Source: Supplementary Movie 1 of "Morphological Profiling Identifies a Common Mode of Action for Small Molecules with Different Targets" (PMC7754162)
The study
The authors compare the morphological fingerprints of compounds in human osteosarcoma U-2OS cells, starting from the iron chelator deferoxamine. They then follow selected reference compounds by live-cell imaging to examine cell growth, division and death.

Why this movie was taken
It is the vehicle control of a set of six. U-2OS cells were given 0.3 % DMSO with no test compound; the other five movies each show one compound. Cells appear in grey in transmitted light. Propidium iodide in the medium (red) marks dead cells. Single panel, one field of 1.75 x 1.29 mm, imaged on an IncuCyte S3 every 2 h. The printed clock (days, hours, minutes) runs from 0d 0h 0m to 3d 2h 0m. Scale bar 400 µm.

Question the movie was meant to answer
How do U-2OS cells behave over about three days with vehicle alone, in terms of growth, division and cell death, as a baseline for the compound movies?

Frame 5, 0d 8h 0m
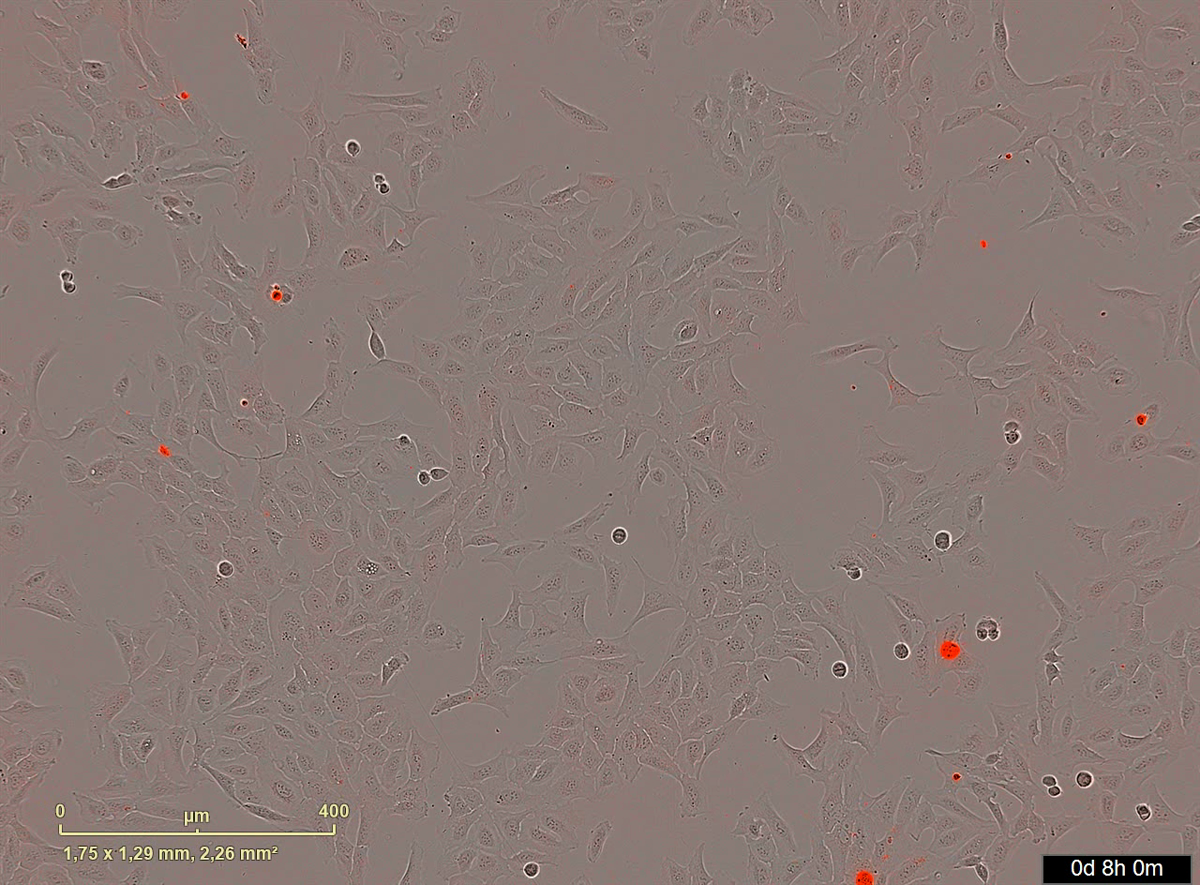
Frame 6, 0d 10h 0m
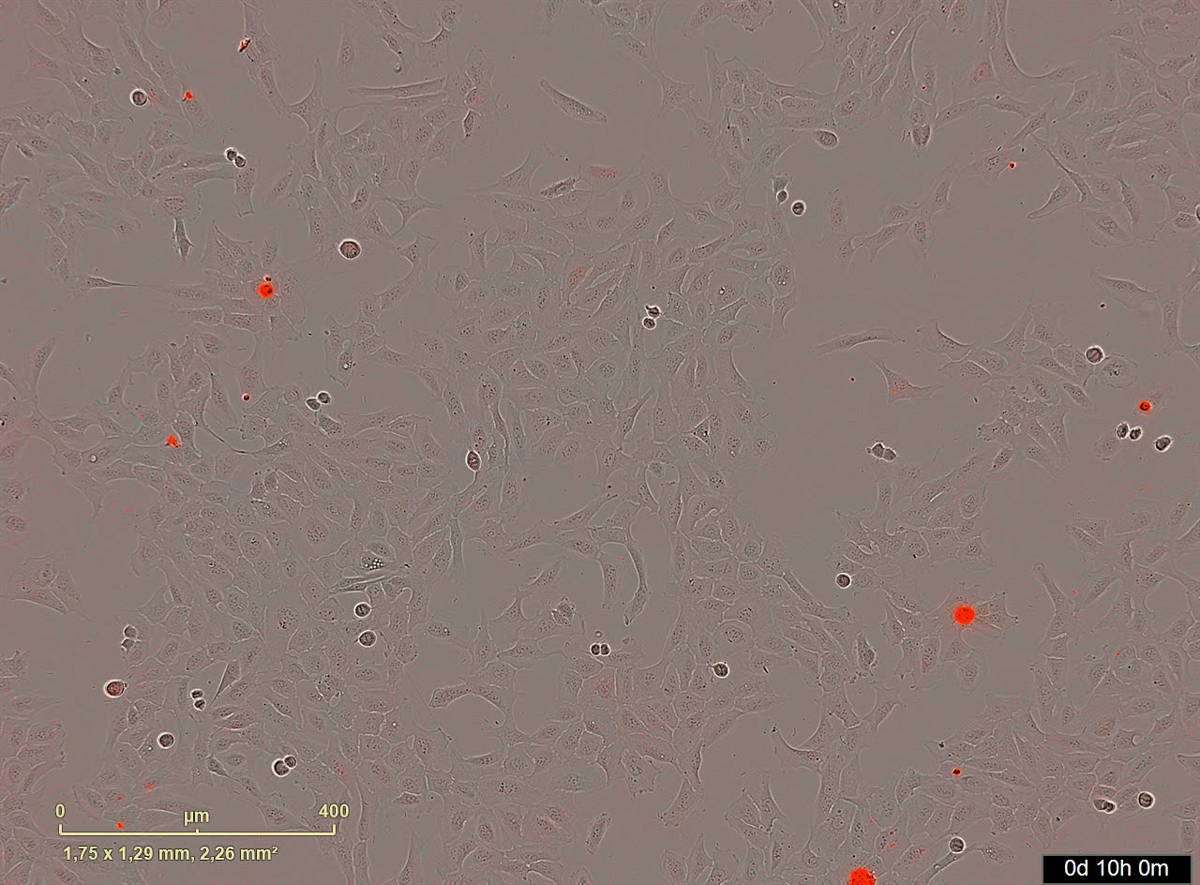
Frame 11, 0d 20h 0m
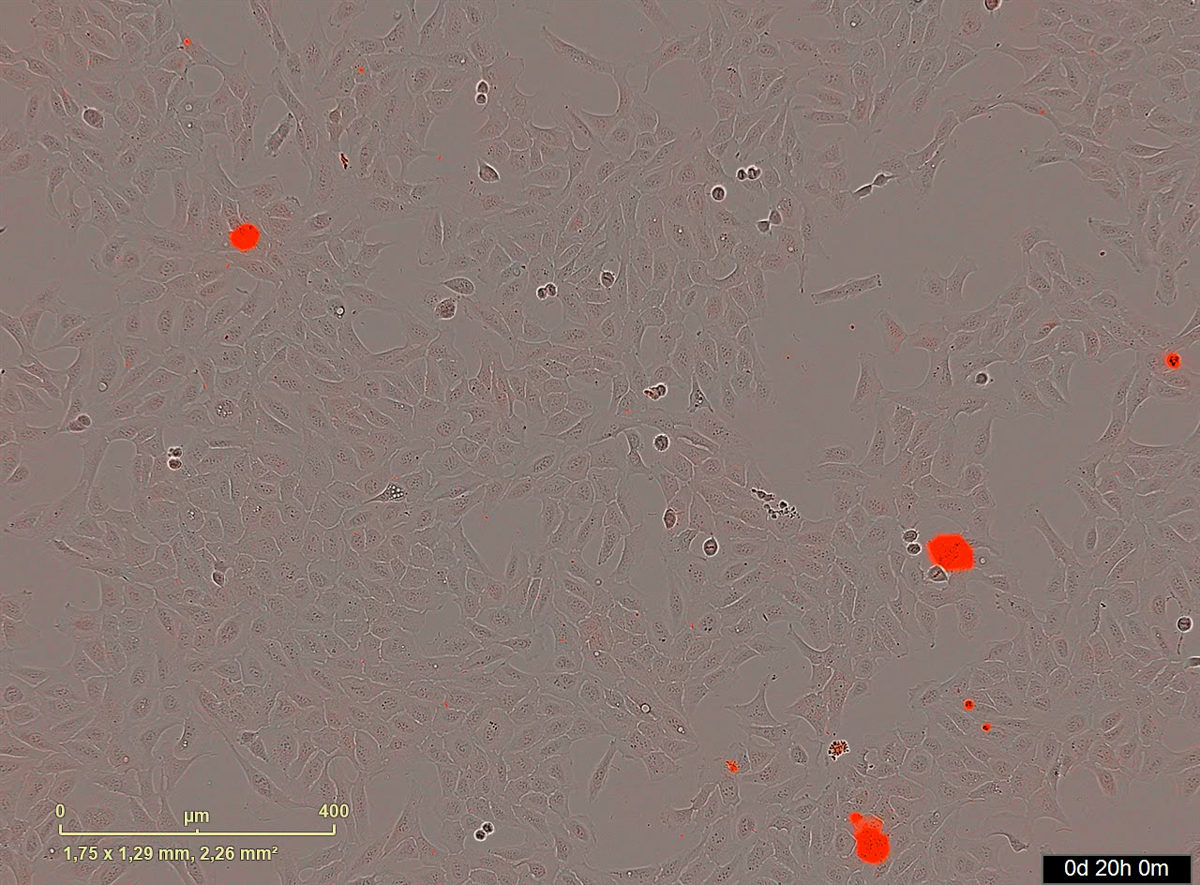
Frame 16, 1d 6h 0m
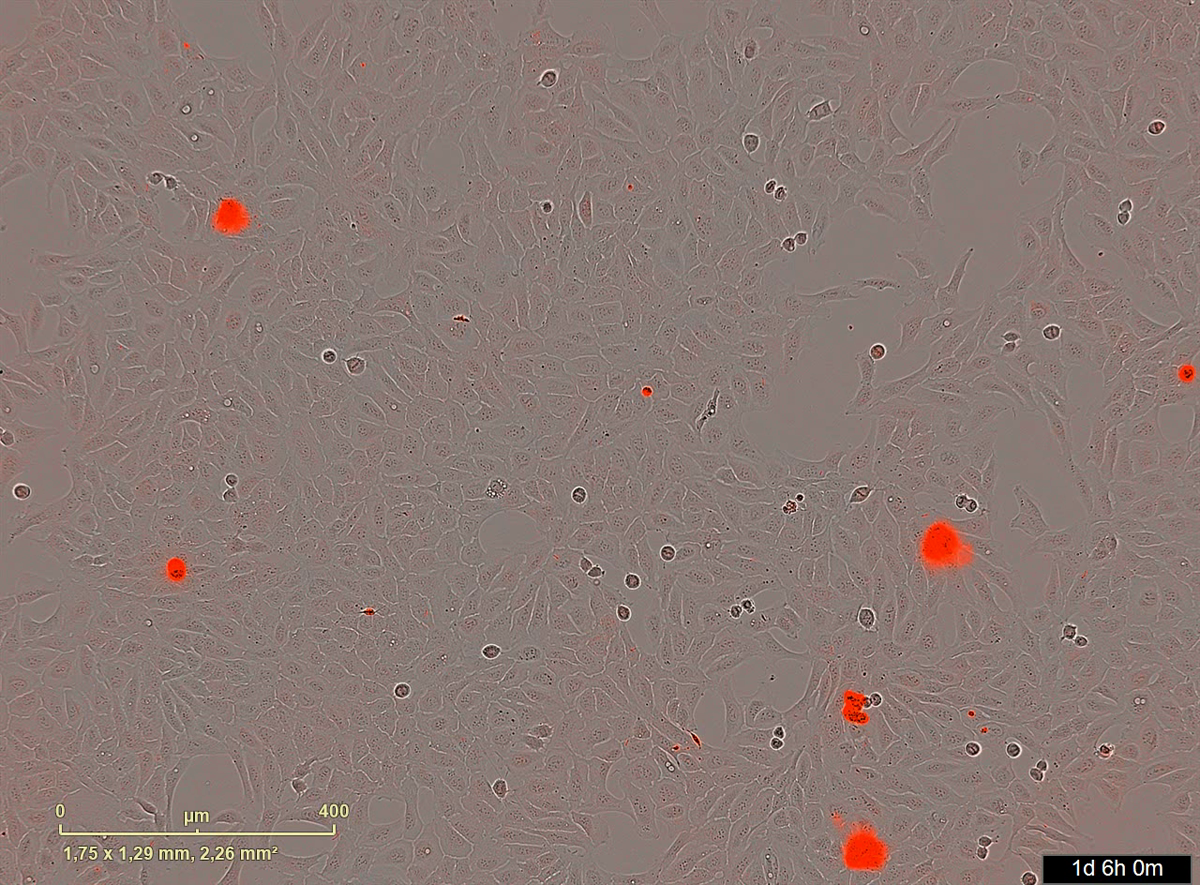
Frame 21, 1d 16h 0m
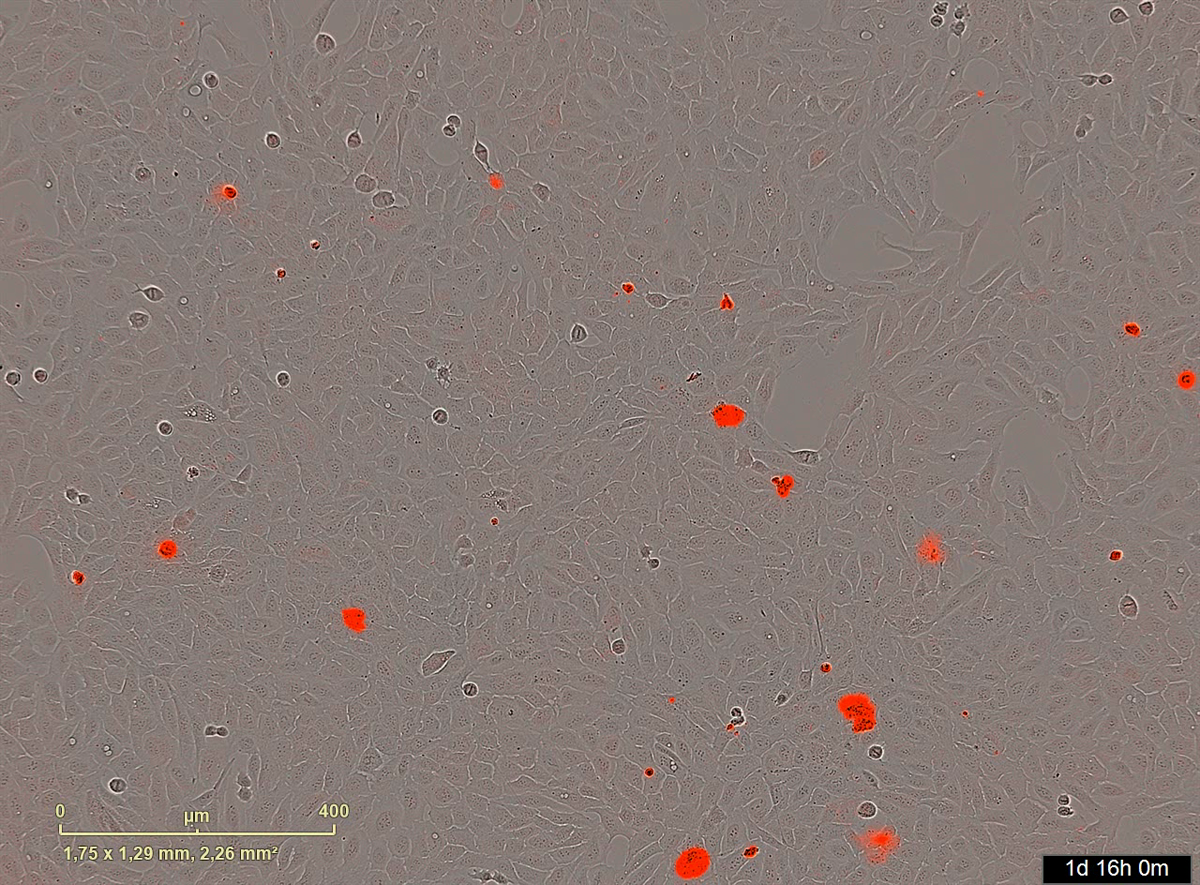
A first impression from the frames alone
Nucleic-acid signal of single corpses expands for many hours to several cell diameters, turns feathery, then fades while the sheet closes over or around it. Seen: a compact stained body widens over roughly a day (by the gap, about 32 µm at 10 h to about 75 µm at 1d 6h). It then develops a diffuse, fringed margin and dims by 1d 14h to 1d 16h, while newer bodies stay bright. Known: propidium iodide binds DNA and RNA, and a simple permeable corpse should fill its nucleus and stop enlarging. Inference: chromatin decondenses and escapes as an adherent extracellular mat, rather like an extracellular trap, and is then digested or dispersed. This would be an unexpected corpse fate for an epithelial-like cancer line without treatment. Display saturation and out-of-focus bloom could inflate the widths.

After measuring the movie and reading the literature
Some dead-cell stains spread, then fade, under neighbours
In this cancer-cell movie the red DNA/RNA stain of three early dead cells spread to 55-75 µm over about a day, then frayed and faded while living cells moved and divided at the same spot; across six movies about half of the isolated stained bodies widened, but only about one in ten became that large.

What the material is cannot be tested here: there is no DNA or histone marker, no nuclease and no depth information. What follows is about the shape and life of a stain.

A dead cell with a failed membrane should light up with propidium iodide and stay a small dot. Three early corpses in this U-2OS control movie do not. The one by the gap is 32 µm wide at 10 h, 75 µm at 28 h, fringed by then, and nearly gone at 48 h. The bottom and upper-left ones widen and fade too. So 3 of 3 match the reader's description.

How general is it? Among isolated bodies, 50 of 98 over six movies widened more than 1.5-fold, but only 9 of 98 reached 50 µm. In s007 only 5 of 29 widened. Large discs are thus a minority fate, not specific to vehicle.

Is it a display effect? Red is clipped, so brightening alone can widen a spot. For the gap disc's biggest step, at 10-12 h, a clipped-profile fit does favour brightening; after that the fitted width about doubles, and the unsaturated patch is still some 50 µm across at half maximum. Among growers, 32 of 48 widen in the fit and 16 do not, including a large s003 disc. Bloom therefore remains a real rival for ordinary bodies, less so for the large ones. Two discs also jumped together just when the plate shifted, so a jolt may have contributed.

The fade is real for the gap and bottom discs. Display gain dipped at 38-42 h but recovered at 44-46 h while they stayed dim. Across movies 31 of 47 isolated bodies lost over half their signal by 20 h after peak, but only 2 of 13 in s004, where the gain correction is unreliable.

Transmitted light shows no corpse of matching size under the gap disc. Living cells are in focus within it, and a rounded cell and a daughter pair were seen there. One s003 corpse ended as puncta beside vacuoles in living cells. I infer that chromatin swells out of a ruptured nucleus, spreads thinly and is dispersed, digested or taken up. An active 'trap' is not needed.

The paper plots only summed PI (Figures 5A, 7A) and does not mention this. The nearest opened work is U2OS cells forced to express PAD4, which release web-like chromatin; apoptotic tumour cells also expel chromatin. What remains new is the day-long time course in untreated cells. Unsaturated raw images, H2B and DNase versus RNase would decide.

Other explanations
1. Saturation bloom plus dye loading of an unchanging corpse: about 0.15 for the large discs, about 0.4 for ordinary small wideners. For: clipped display; f6-f7 gap step; 16 of 48 growers without width increase. Against: later width doubling with falling fitted amplitude, polygonal shape, tails.
2. Corpse lifting out of focus: 0.05. For: soft late edge. Against: sharp edge while expanding; moves with the sheet; a 10x lens would need roughly 100 µm or more of defocus (my estimate).
3. Gain or dye drift as main cause: about 0.03. It exaggerates the fade at f20-22 only.
4. Merging: true for late clusters and inflates the unfiltered counts; not for the isolated gap disc.
5. A plate jolt at 10-12 h triggering or speeding two discs: possible, not excluded.
6. Active Padi4-type nuclear expulsion as against passive swelling: undecided, about 0.15 for active.
7. Fade by nuclease, uptake, dispersal or dye loss: undecided.

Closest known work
Nearest opened: PMC3463874 (passages). U2OS cells forced to express PAD4 rupture and release web-like decondensed chromatin. Same line, similar product; differs in forced PAD4, fixed and stained cells, no spontaneous death or later fate in the passages read.
PMC10042736 (opened, passages): apoptotic breast and other tumour cells expel chromatin, with a rapid rise in H2B-marked area, Padi4-dependent; induced death, other lines.
PMC12317086 (opened, passages): proteomics of these products, rich in adhesion molecules; no time course in the passages read.
PMC6138659 (opened, passages): chromatin swelling drives neutrophil trap release.
Seen as abstracts or openings only: PMC5004888, PMC9959986, PMC3846476, PMC5712531.
Left as new: only the day-long spread-and-loss time course of a PI-positive corpse in untreated U-2OS, shown well for three corpses.

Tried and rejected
Rejected as main cause: gain drift, focus shift at the jump, duplicated frames, merging for the isolated gap disc, vehicle-only effect. Withdrawn from my first version: 'routine' 50-75 µm mats with a stereotyped 12 h growth, because only 9 of 98 isolated bodies reached 50 µm and the growth period differs between movies. Not excluded: jolt at 10-12 h; bloom for many small bodies. Searches for a published account of PI loss from old corpses in kinetic assays found nothing direct, a limited open-access keyword search.

